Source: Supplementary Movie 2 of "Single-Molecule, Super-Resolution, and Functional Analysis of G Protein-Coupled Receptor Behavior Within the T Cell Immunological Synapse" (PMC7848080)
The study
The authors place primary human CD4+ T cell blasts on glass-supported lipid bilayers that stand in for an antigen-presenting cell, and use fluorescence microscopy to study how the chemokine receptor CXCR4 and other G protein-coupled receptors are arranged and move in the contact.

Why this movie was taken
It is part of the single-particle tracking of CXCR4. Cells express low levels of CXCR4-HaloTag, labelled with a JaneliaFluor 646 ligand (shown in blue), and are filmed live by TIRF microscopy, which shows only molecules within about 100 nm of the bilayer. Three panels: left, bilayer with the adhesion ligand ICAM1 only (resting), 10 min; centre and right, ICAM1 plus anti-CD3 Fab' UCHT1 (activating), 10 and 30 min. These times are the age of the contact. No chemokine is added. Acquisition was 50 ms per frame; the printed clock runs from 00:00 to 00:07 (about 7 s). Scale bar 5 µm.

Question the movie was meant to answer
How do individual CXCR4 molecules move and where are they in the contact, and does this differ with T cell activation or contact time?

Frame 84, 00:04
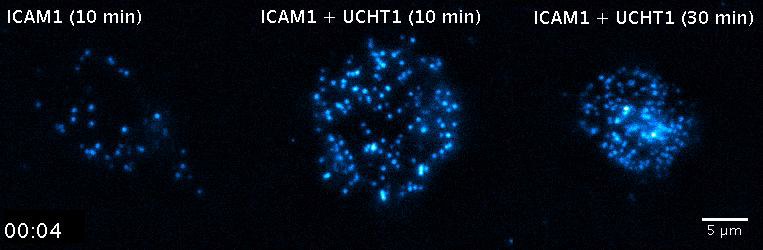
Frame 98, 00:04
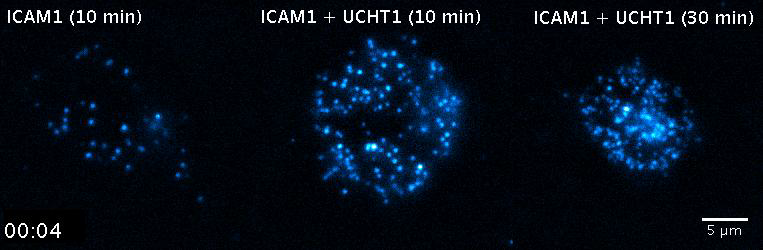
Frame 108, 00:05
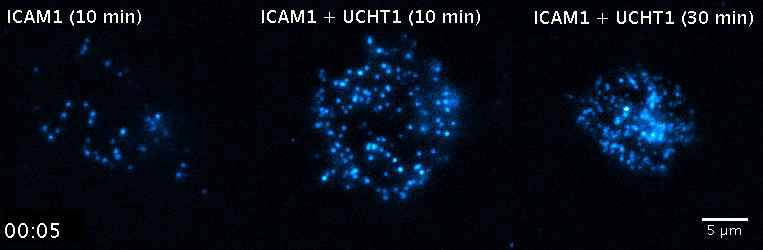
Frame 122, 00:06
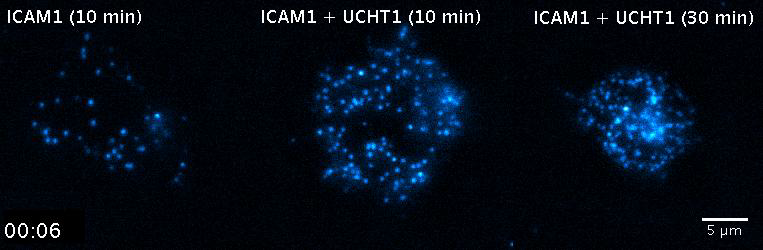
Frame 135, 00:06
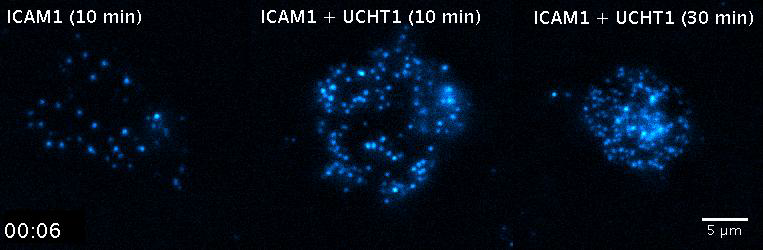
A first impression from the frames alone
CXCR4 haze brightens and concentrates into a patch while the rest of the contact fades. Seen: diffuse signal on the right strengthens from about frame 92-100 and becomes a compact bright patch near the margin by about frames 131-153, while resolved receptors elsewhere thin out. Known: bleaching only removes signal, and TIRF favours material close to the bilayer. Inference: unbleached CXCR4 is being brought into the imaged layer at one side, perhaps a recycling or peri-centrosomal vesicle pool approaching the synapse. Alternatives are fast surface receptors, overlapping molecules, or the membrane settling closer to the glass. A one-sided supply site forming in seconds without chemokine is not explained by the background.

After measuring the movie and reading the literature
Receptor glow brightens at one cell edge
In one activated T cell, filmed once, a blurred glow of the receptor CXCR4 at one edge of the contact roughly doubles in about three seconds while most of the contact dims; the cause was not tested, and shifting membrane at that edge is about as likely as a store of receptors coming from inside.

What is untested comes first. Without a membrane dye, IRM, an organelle marker or separate surface and internal labels in this cell, the cause cannot be established. This is one event in one cell.

What is seen: near the right margin of the activated 10-min cell, CXCR4 signal between resolved spots rises from about 16 to 38 units over about 2.6 s, ending about twice its starting level of 20. About three quarters of the gain is diffuse. Meanwhile 10 of 12 angular sectors of the contact fall or stay flat in mean signal. Background, spot width elsewhere and frame sequence are steady, so it is not a splice, focus or scaling fault. The observation stands, with one correction: haze was already present lower on the right, and the right side as a whole regains only a little of its initial signal.

What it means: bleaching cannot raise signal, so light entered the imaged layer there or was gathered there. I lean towards the margin retracting and partly re-spreading, with tilted or folded membrane entering the field (about 40%). The edge, corrected for brightness, moves out 0.7-0.8 µm with the rise, r=0.76-0.87 after frame 61. Several measurements count against this. The whole-movie correlation is only 0.40-0.48, the edge ends no further out than it began although haze is doubled, haze still rises in an edge-following window, and the inner zone rises first. Resolved spots in the surrounding haze dim relative to the rest, so simple settling onto the glass is unlikely. An internal pool approaching the bilayer is nearly as likely (about 35%), since the dye was loaded on live cells. But no marker supports it, and resolved spots in the patch did not increase. Crowded surface receptors remain possible (about 15%).

How special: scaled to cell brightness, 0 of 12 cells in three other movies show as large a diffuse rise, but the resting cell of this movie does (0.28 against 0.25). As a plain ratio 3 of 12 match or exceed it. Local rises are therefore common, and activation is not shown to matter.

The source-paper passages and the three figures of this experiment (Figs 1, 2, S1) do not report it. The nearest opened work is the mobile TCR endosomal network of PMC5913236; membrane height differences are known from PMC8587899. What remains new is a single brief, one-sided CXCR4 event of unknown cause.

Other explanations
1. Internal CXCR4 pool moving towards the bilayer, about 35% (inference). FOR: mainly diffuse gain against bleaching, final haze twice the starting haze, inner zone first. JF646 HaloTag ligand was loaded for 30 min at 37 C and enters cells (established knowledge), so an internal pool would be labelled. The paper lists intracellular delivery as a possible source of central CXCR4. AGAINST: no marker; no fusion flash seen by eye (not measured); no gain in resolved surface spots; position is marginal, whereas the TCR endosomal structure in PMC5913236 is central at the MTOC.
2. Crowded or fast surface receptors, about 15%. FOR: a bright group of spots stays together from about frame 131; patch spots are brighter late than elsewhere (116 vs 94) and slightly wider (1.77 vs 1.64 px). AGAINST: detected spots per frame fell, 5.1 to 3.3, though overlap would hide some; haze temporal noise per unit signal is low (0.51 vs about 0.9 in sparse regions), weak because brightness differs and the display is compressed.
3. Sliding of haze already present lower on the right, about 7%. FOR: centroid drift of about 16 px. AGAINST: the lower zone does not dim during the rise (47 to 52-54).
4. Display, focus or bleaching artefact, about 3%.

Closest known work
Nearest opened: PMC5913236. In activated Jurkat cells TCR-zeta and flotillin vesicles move continuously between centre and periphery of the synapse, with a central endosomal structure at the MTOC. Same: a mobile endosomal pool at the synapse. Differs: TCR not CXCR4, minutes not seconds, central not marginal.
PMC8587899 (opened): TCR-bearing membrane can sit about 100 nm up within the synapse. Same: height differences large enough to alter TIRF brightness. Differs: fixed cells, TCR.
PMC7848080 (opened): source paper; suggests intracellular CXCR4 delivery, without this event.
Listed in search only, not opened: PMC6763463, PMC7749148, PMC8222795.
What is left as new: a single seconds-long, one-sided rise of diffuse CXCR4 signal at the margin of one cell, cause unknown.

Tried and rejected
Splice, duplicate frames and background shift, global defocus and bleaching-only contrast rejected. 
A first null search in 15 cells gave inflated ratios in near-empty windows and was set aside; a check repeats it with scaled gains. Diffuse gain scaled to cell brightness: 0.25 here; resting cell 0.28; 30-min cell 0.11; the 12 cells of other movies 0.02-0.19. Absolute gain: 18.6 here against at most 10.0 elsewhere. The ratio and total-signal versions do not single this cell out (see repeats). 
The 120-degree right-hand sector test went against a net right-side gain: 19.8 to 18.9, with the 330-360 degree sector losing (0.56 in mean, 0.61 diffuse). Four other sectors also showed small diffuse rises (x1.06-1.09). 
Edge correlation of 0.94 was partly threshold bias.

